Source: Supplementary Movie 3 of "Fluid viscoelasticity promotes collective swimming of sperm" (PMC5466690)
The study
The authors put fresh bull (Bos taurus) sperm into shallow microfluidic chambers filled with fluids of different mechanical properties, film them near a flat surface, and test how the viscosity and elasticity of the fluid affect swimming.

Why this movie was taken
It is the viscoelastic condition, to be compared with companion movies in standard medium and in a viscous, non-elastic fluid (3% PVP). The fluid is standard medium with long-chain polyacrylamide, a model for cervical mucus; the text cites this movie for the 1% solution. Single panel, phase contrast (10X objective), no fluorescent marker, wild-type cells at 38.5 °C, chamber 120 µm deep. Each sperm has a paddle-shaped head, about 10 µm long and 5 µm wide, and one flagellum 50–60 µm long. No clock or scale bar is printed; the paper gives 17.8–19.55 or 180–190 frames per second, without saying which applies here. 70 frames.

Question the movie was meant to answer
How do sperm move and orient, individually and relative to their neighbours, in a viscoelastic fluid?

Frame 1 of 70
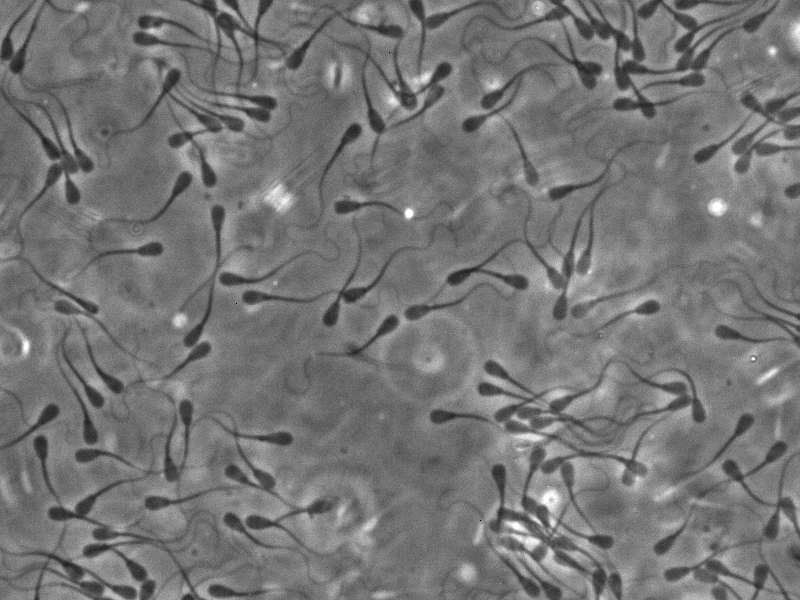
Each bull sperm is a self-propelled cell: a flat head carries the condensed paternal genome, and dynein motors along the axoneme slide microtubules to bend the flagellum, using ATP from midpiece mitochondria and glycolysis. Bending waves travelling toward the tail tip push the cell head-first. At this scale inertia is negligible, so the fluid's mechanics shape both the beat and the forces between neighbours. Long polyacrylamide chains make this fluid elastic as well as viscous, as in cervical mucus, and the experiment asks whether that changes how sperm swim and whether they align or travel together.

Many sperm already lie near the focal plane with their broad head faces in view, suggesting that they swim along the surface. Many flagella are nearly straight behind the head and curve more strongly toward the tip, consistent with the damped proximal beat reported for sperm in viscous and viscoelastic media. Orientation is locally ordered but globally mixed: several small groups have heads pointing the same way and tails trailing together, yet different groups face different directions, and many sperm are alone. Such groups could be swimming together, crossing by chance or stuck to one another; a single frame cannot distinguish these, or show which cells are motile.

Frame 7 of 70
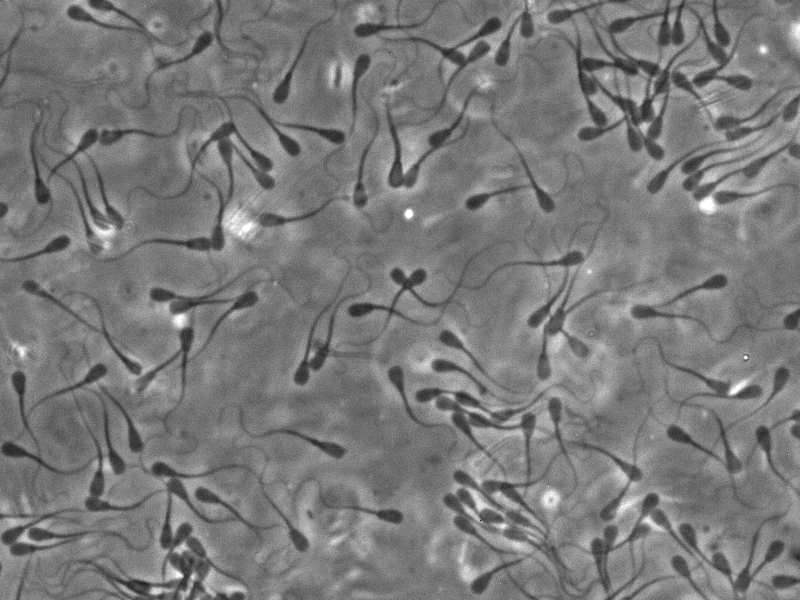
The sperm are swimming vigorously head-first, and some move as aligned companions. One isolated cell advances just over three head lengths while a fixed speck beside it stays put, so flagellar thrust rather than bulk flow drives it. That displacement gives a plausible speed, roughly 100 µm/s, only at the lower frame rate, making this interval about a third of a second.

Near the centre, two sperm that began at an angle turn nearly parallel and swim on with their flagella side by side. Below and to one side of them, a mixed cluster sorts itself out: cells facing opposite ways separate, leaving a compact group advancing with its heads together and tails trailing. This favours co-swimming over chance overlap there, although brief adhesion remains possible. Elastic stress in the polymer could help hold neighbours together, but steric and flagellar contact could also align them.

Proximity alone is not enough: two sperm cross head over head and begin to separate, and another group fans apart as it advances.

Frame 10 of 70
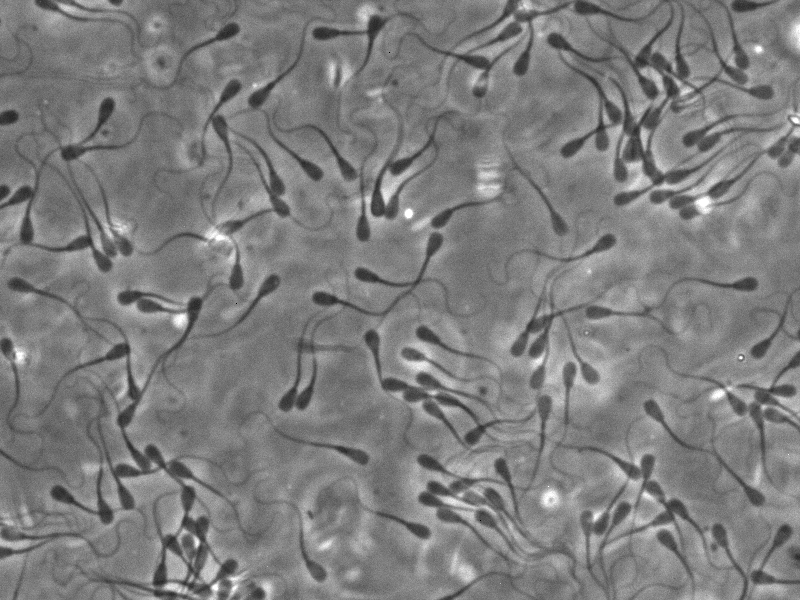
Groups that formed earlier are persisting while the cells in them keep swimming, which strengthens the case for co-swimming. The near-parallel pair left of centre has drawn level: one head was half overlapping the other, and now both advance side by side with similarly curved flagella, suggesting beats close to in phase. A second pair farther left keeps its spacing as it swims on, and the compact lower group still moves heads first with its tails gathered behind it.

Crossing is a different outcome. The two sperm that met head over head have passed one another and gone separate ways, showing no lasting adhesion; one now runs nearly parallel to another neighbour. Approach angle therefore probably matters: shallow encounters leave flagella alongside each other long enough for polymer stress, hydrodynamic coupling or contact to align them, whereas steep ones end too quickly. These few encounters cannot separate those mechanisms, and elasticity's role needs the companion fluids.

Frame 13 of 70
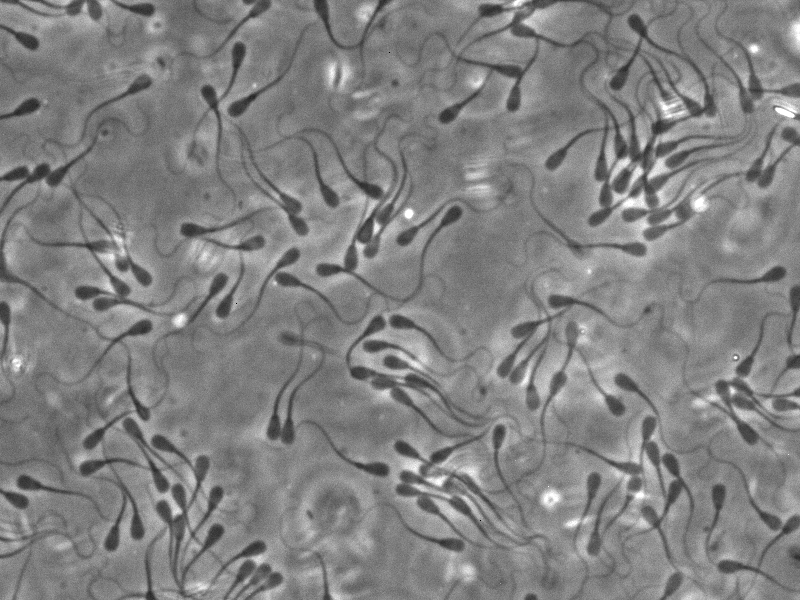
Companions hold their alignment through roughly one more beat, and neighbouring groups stay cohesive as they advance. The pair left of centre closes the small gap between its heads while the two flagella sweep through matching curves, consistent with nearly synchronous beating. A defocused sperm lies across their tails without visibly deflecting them, so it is probably at another depth and overlap does not always mean contact.

In the lower left, a crowded patch opens into a fan: heads spread apart while tails still converge. The group is therefore not held by head-to-head sticking; flagellar coupling through the fluid, contact between tails, or a shared path could each explain it.

Membership also looks changeable. One sperm crosses from the central group to the edge of the lower one, and another at the central group's front turns while its flagellum bows around the oncoming heads, suggesting contact steering. In the upper right, two differently directed streams pack together, so steep approaches may not always end in separation.

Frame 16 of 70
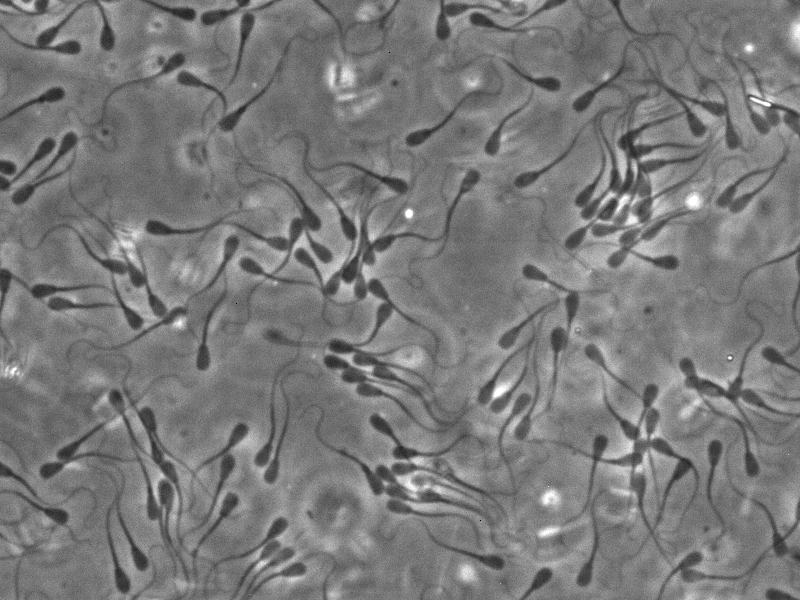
The aligned groups are pushing on through traffic, and head-on encounters now show their limits. The central group advances and packs its heads more tightly, while the contrarily oriented sperm at its front swings clear as its hooked flagellum unbends, leaving cells that share a heading. This supports contact steering and suggests that misaligned cells are sorted out of a group as aligned ones stay.

A lone sperm facing the lower group has its head almost stopped where the two meet and turns obliquely, while that group keeps advancing. Contact probably blocks it, though stress in the polymer between the heads could add resistance.

The pair left of centre remains parallel, but one sperm slips ahead by roughly half a head length, so its members are not rigidly bound. Two antiparallel sperm farther left pass and separate. In the upper right, another sperm crosses beneath the packed group's heads without being recruited, again suggesting that a steep approach disfavours joining.

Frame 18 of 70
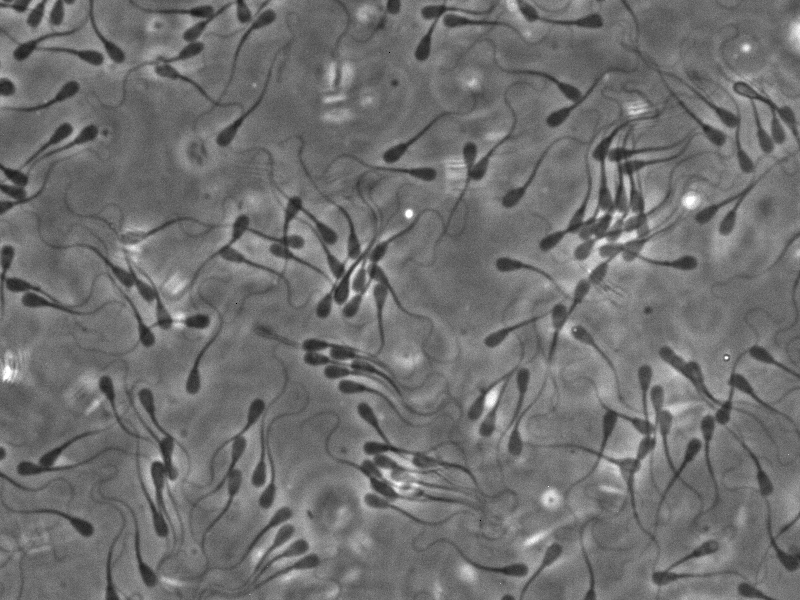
The aligned groups keep their cohesion at close to full speed, while cells meeting them the wrong way pay a cost. The central group advances about one head length with its heads still side by side and flagella gathered in matching curves, as expected if neighbours share similar beat timing. The contrary sperm at its front has now pulled its flagellum free; the tail straightens, and the cell swims into another oncoming group.

The lone sperm facing the lower group was slowed rather than blocked: its head works in among the opposing heads while its flagellum bows strongly, probably because it keeps generating thrust against that resistance. Farther left, a steep crosser passes just ahead of a small group; the head nearest its flagellum briefly stalls, consistent with contact, while its neighbour continues.

The left-of-centre pair stays parallel, although its leader's offset grows to about one head length, so alignment does not require matched speed. An oppositely directed sperm glides past their tails without turning.

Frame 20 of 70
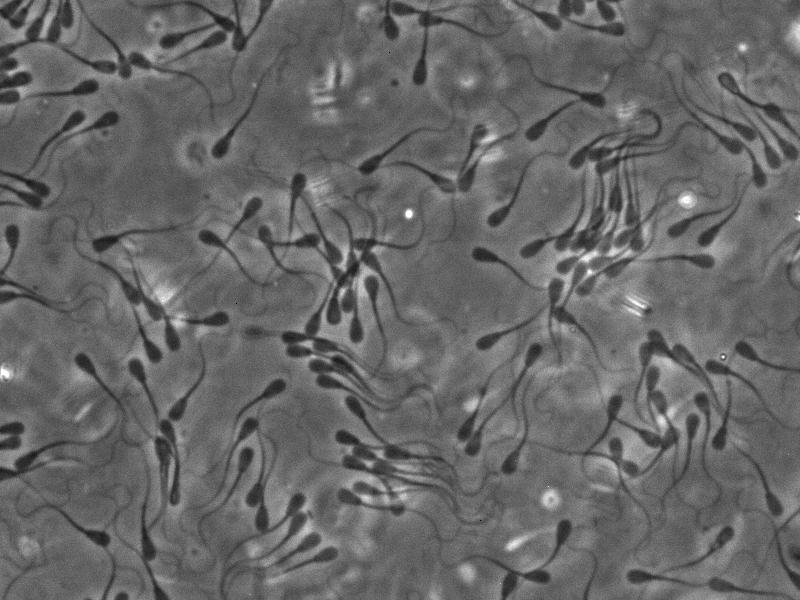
The groups now meet one another at steep angles without merging, while each keeps its own heading. The central group advances about one head length with its staggered order almost unchanged, and its flagella curve together, again suggesting similar beat timing. Sperm descending from the neighbouring cluster have just brought their leading head against its front. One oppositely directed cell beside those descending sperm barely advances, probably hindered by their contact or displaced fluid.

In the lower group, the contrary sperm appears to have worked its head through to the lower flank; a gap now separates the two lowest heads from the rest, yet both parts still face the same way. Cohesion therefore looks weak enough to yield locally without losing alignment.

In the upper right, sperm cross the packed group's tails without joining, one flagellum bent into a tight hook. By contrast, the fan of four near the bottom advances together with its spacing preserved. Shared heading still predicts companionship better than proximity, though elasticity's contribution remains untested here.

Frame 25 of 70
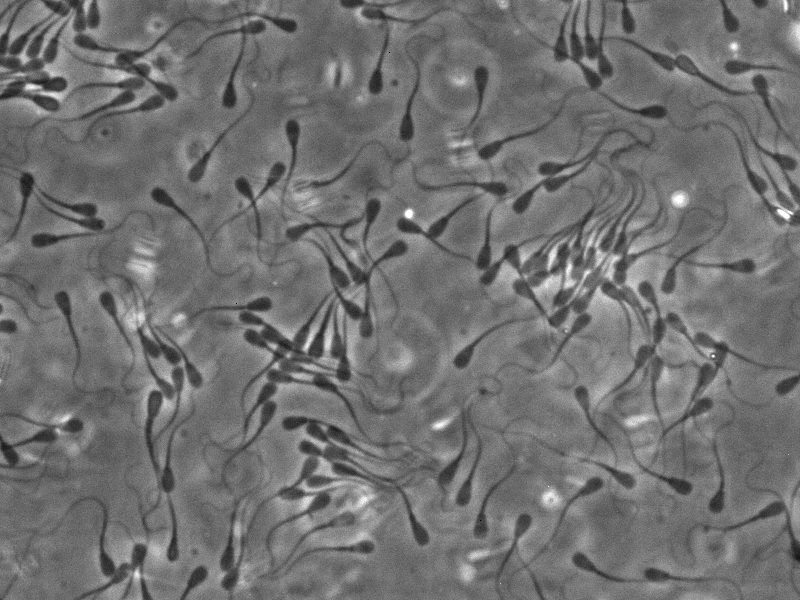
Aligned groups now collide broadside, and crowding costs them speed more readily than heading. The central group keeps advancing but covers only about two head lengths, while a lone sperm leaving the upper-right traffic covers more than three. Sperm descending onto its upper flank slow further, their heads splayed in a row against its members while their flagella still converge. From below, three sperm arrive in file; the first wedges between the group's upper and lower pairs and opens a gap, yet both pairs keep the same heading. Steric contact probably dominates here, with polymer resistance possibly adding to it.

In the lower group, the contrary sperm swims clear, its flagellum straightening behind it, again consistent with misaligned cells being lost from a group while aligned ones stay.

The bottom fan's spacing was not stable: its heads spread as its leader meets the lower group's flank. Alignment therefore seems more robust than spacing, though elasticity's part remains unresolved.

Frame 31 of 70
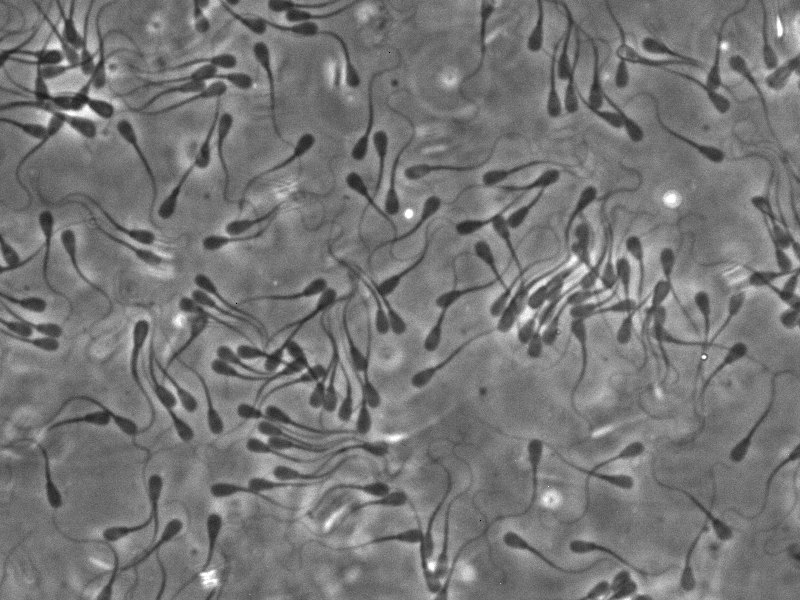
The aligned groups are interpenetrating, and most cells keep their heading through the collision. The sperm descending on the central group thread across its flagella and emerge below with heads again in a row. Heads visibly overlap tails, so cells probably slip past at slightly different depths.

The central group pays in cohesion. The sperm that wedged into it leaves from the opposite flank, but the gap stays and widens. Each part advances roughly two to three head lengths with heads together, on slightly diverging paths, so crossing traffic can divide a group into smaller coherent units.

In the lower group, flagella now lie in nearly parallel curves. An initially oblique contrary sperm turns antiparallel and slides between them, suggesting that steric contact or polymer stress guides cells along neighbouring tails without selecting direction.

At the upper left, four sperm leaving crowded traffic with mixed headings settle side by side and advance about four head lengths. Alignment can therefore re-form after disruption, though elasticity's role remains untested here.

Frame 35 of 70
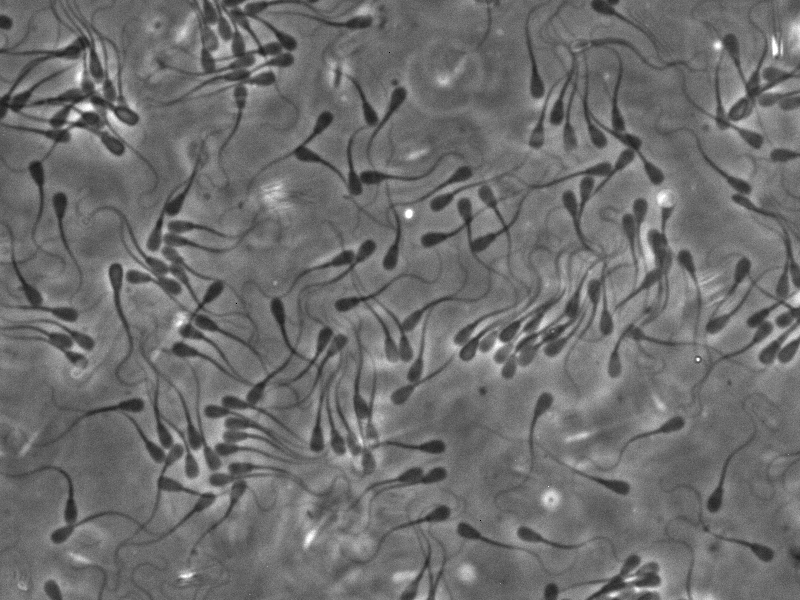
Aligned groups are sorting themselves into cleaner rows as oppositely directed traffic passes through. The lower group now advances as a stack of six or seven heads, with flagella gathered into almost matching curves. The contrary sperm that slid between those tails has emerged behind them still on its heading, supporting the idea that neighbouring flagella guide a cell without reversing it. To the right, a jumbled cluster opens into a neat staggered row of about nine sperm as oppositely facing cells separate from it. Probably polymer stress, hydrodynamic coupling and packing all favour side-by-side swimming; this movie cannot rank them.

The central group's leading units keep drawing away from the lower stack, yet one trio holds together. Two sperm leaving the crowd between them turn nearly parallel and swim off as a new pair. The descending row still crosses the lower tails; some of its heads lose focus, so cells probably change depth to pass. The four sperm that realigned at upper left now meet another descending group broadside, renewing their crowding.

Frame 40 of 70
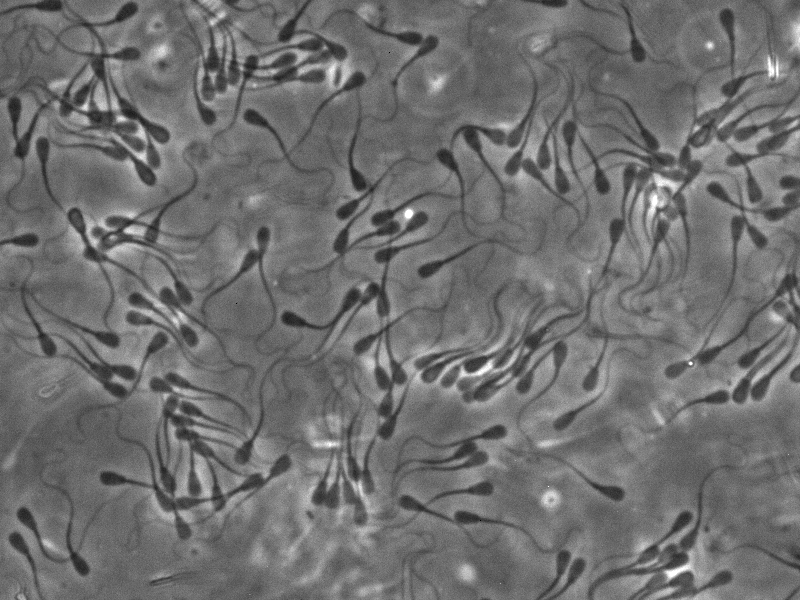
Groups can tighten without crowding forcing them together, and they can survive a broadside crossing. To the right of the lower traffic, three similarly directed sperm close up sideways in fairly open fluid: as the leader advances nearly three head lengths, the lateral spread of their heads falls from about one head length to about half of one. They end in a staggered file, the leader slightly ahead and the tails in neighbouring curves. Packing alone would not easily explain this. Polymer stress or hydrodynamic coupling may draw them together, though converging paths remain possible.

The descending row emerges below the lower stack's tails with its heads closely spaced and its flagella gathered behind, so the crossing did not disperse it. The lower stack now drives its own heads across another downward-facing group, and both keep their headings. The nine-cell row also stays aligned, with similarly curved flagella.

Nearby, a contrary sperm slips past the front of a close pair and swims clear, leaving the pair side by side. Even close contact is therefore reversible, which argues against strong adhesion. Shared heading again separates lasting companions from passing encounters.

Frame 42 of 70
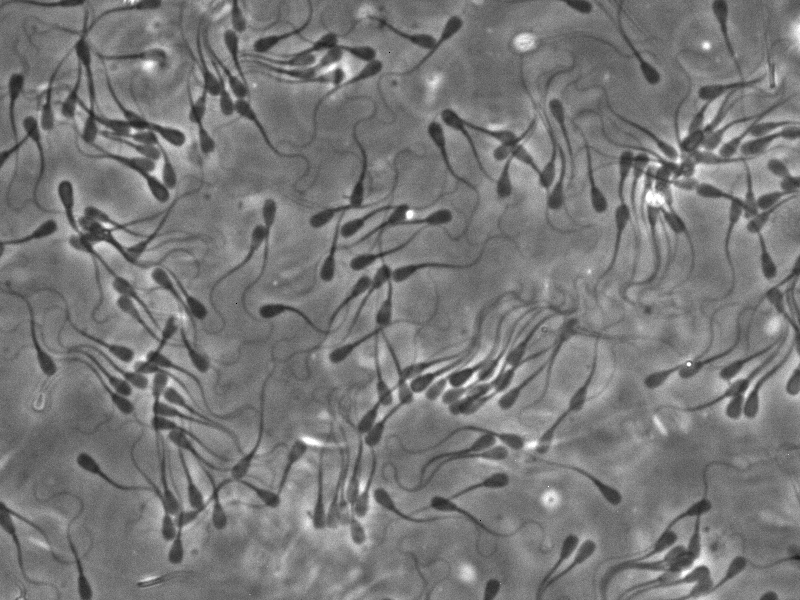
Over this tenth of a second or so, the sperm show that what a group loses in a collision depends on who meets it head-on. A loose swimmer in the centre advances just over one head length. In the upper right, the upward-facing group pressed against oncoming heads gains less than half of one, although its flagella stay gathered side by side. Steric blocking probably dominates there, with polymer compressed between the heads possibly adding resistance. The nine-cell row is also slowed as its leading heads reach descending sperm, yet its flagella keep nearly matching waves.

Antiparallel cells escape such jams more easily: above the lower stack, sperm facing opposite ways slide past, leaving a pair side by side. At the upper left, the right-facing group pulls clear of the descending one, and both keep their headings.

The trio in open fluid tightens again, its heads nearly touching, so its approach is sustained. Converging paths could still explain it; only the companion fluids can test elasticity.

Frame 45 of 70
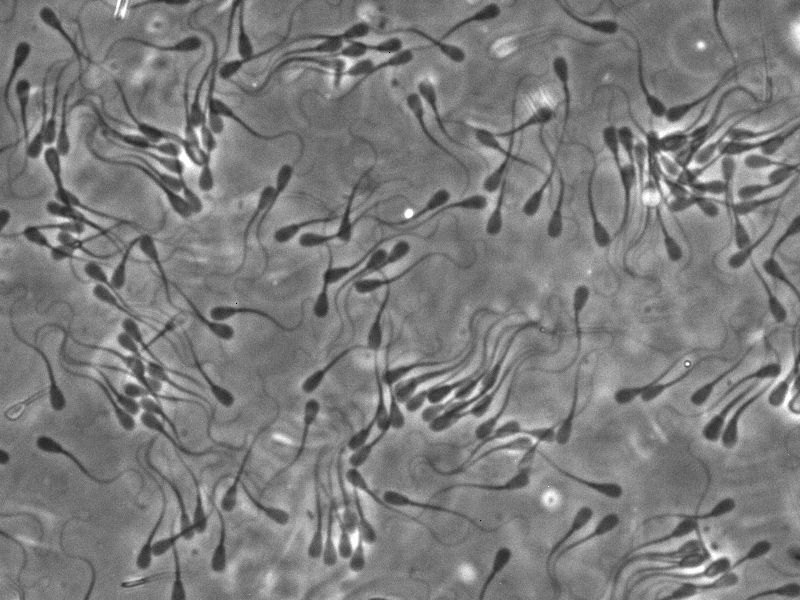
At the upper left, the aligned groups are packing into tighter rows as they collide. The group facing down to the right advances into the descending cells. Its heads stack side by side and its flagella gather into nearly matching curves, consistent with similar beat timing. Contact with the oncoming cells now probably helps compress this row, so it is weaker evidence for polymer-mediated attraction than tightening in open fluid.

Below it, two groups facing nearly opposite ways interdigitate and slow, yet each keeps its heading. A contrary sperm among their tails makes almost no headway, probably hindered by the flagella around it; its head looks pale only where it overlies a bright, immobile out-of-focus object, so this is no sign of a change in depth.

The upper-right jam is partly yielding: its two leading upward cells gain about one head length while staying abreast. The blockage is therefore temporary. The row that emerged below the lower traffic also advances cohesively, its heads spreading into a more even rank. The trio now meets crossing sperm, ending its relatively isolated approach.

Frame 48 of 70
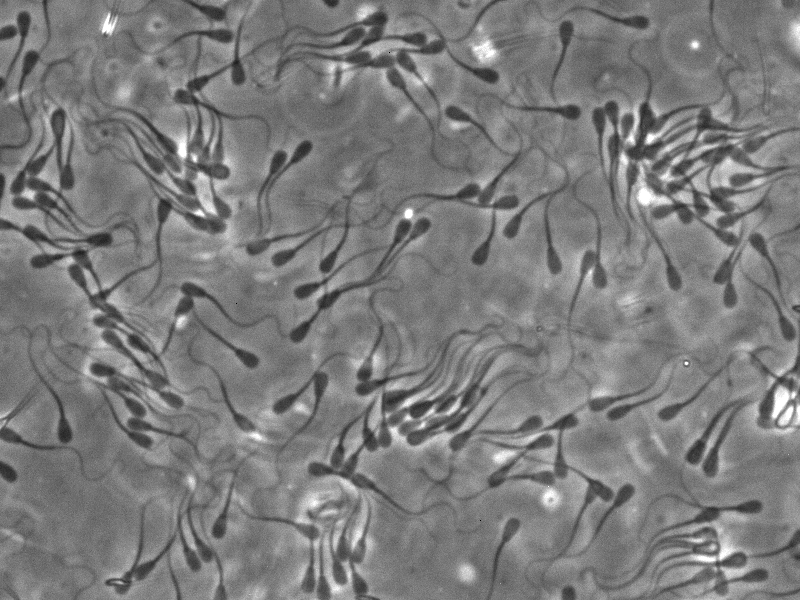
Steep collisions can redirect sperm as well as let them pass. At the upper left, the row facing down and right pushes forward about one and a half head lengths against descending cells. Two of the descending heads swing toward the row's heading, and the foremost ends up beside its leaders. Steric contact probably turns them, perhaps with polymer stress adding torque, so my earlier link between steep approach and failure to join is too strict when a cell meets a whole row.

Below, the two opposed groups draw past each other in alternating files, most cells keeping their headings. The contrary sperm at their edge still gains less than one head length, its tail still among theirs, so entanglement with opposed flagella probably holds it back.

The nine-cell row also advances only about one head length, while nearby free swimmers cover more, yet its flagella retain matching waves. Crowding again costs speed before alignment.

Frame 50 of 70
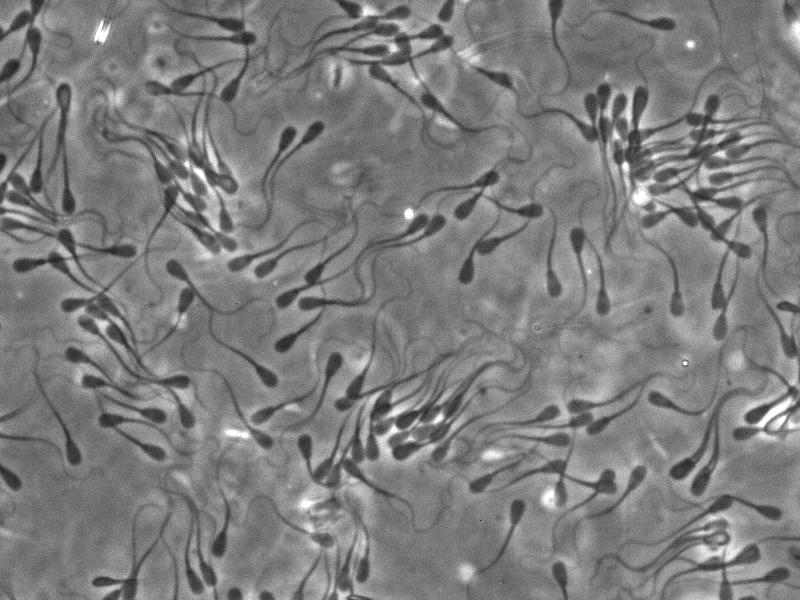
The opposed groups at the left are completing their exchange, and release from the crowd loosens alignment. Cells facing up-left and down-right have largely slid past one another without reversing. As two right-facing neighbours emerge, their heads splay apart, one toward the right and the other downward. The surrounding cells had therefore probably helped hold them parallel, so steric confinement contributes to order here.

Confinement is not the whole explanation. Near the centre and at the lower right, pairs in open fluid advance about one head length, staying abreast with closely matching flagellar curves. This fits hydrodynamic or elastic coupling, although simply sharing a heading could also keep them together over so short an interval.

Above, a redirected sperm stays beside the row's leaders as they advance about one head length, supporting recruitment. The upper-right jam yields further: four upward-facing cells push ahead nearly abreast, while a sperm meeting their flank swings downward, probably through contact.

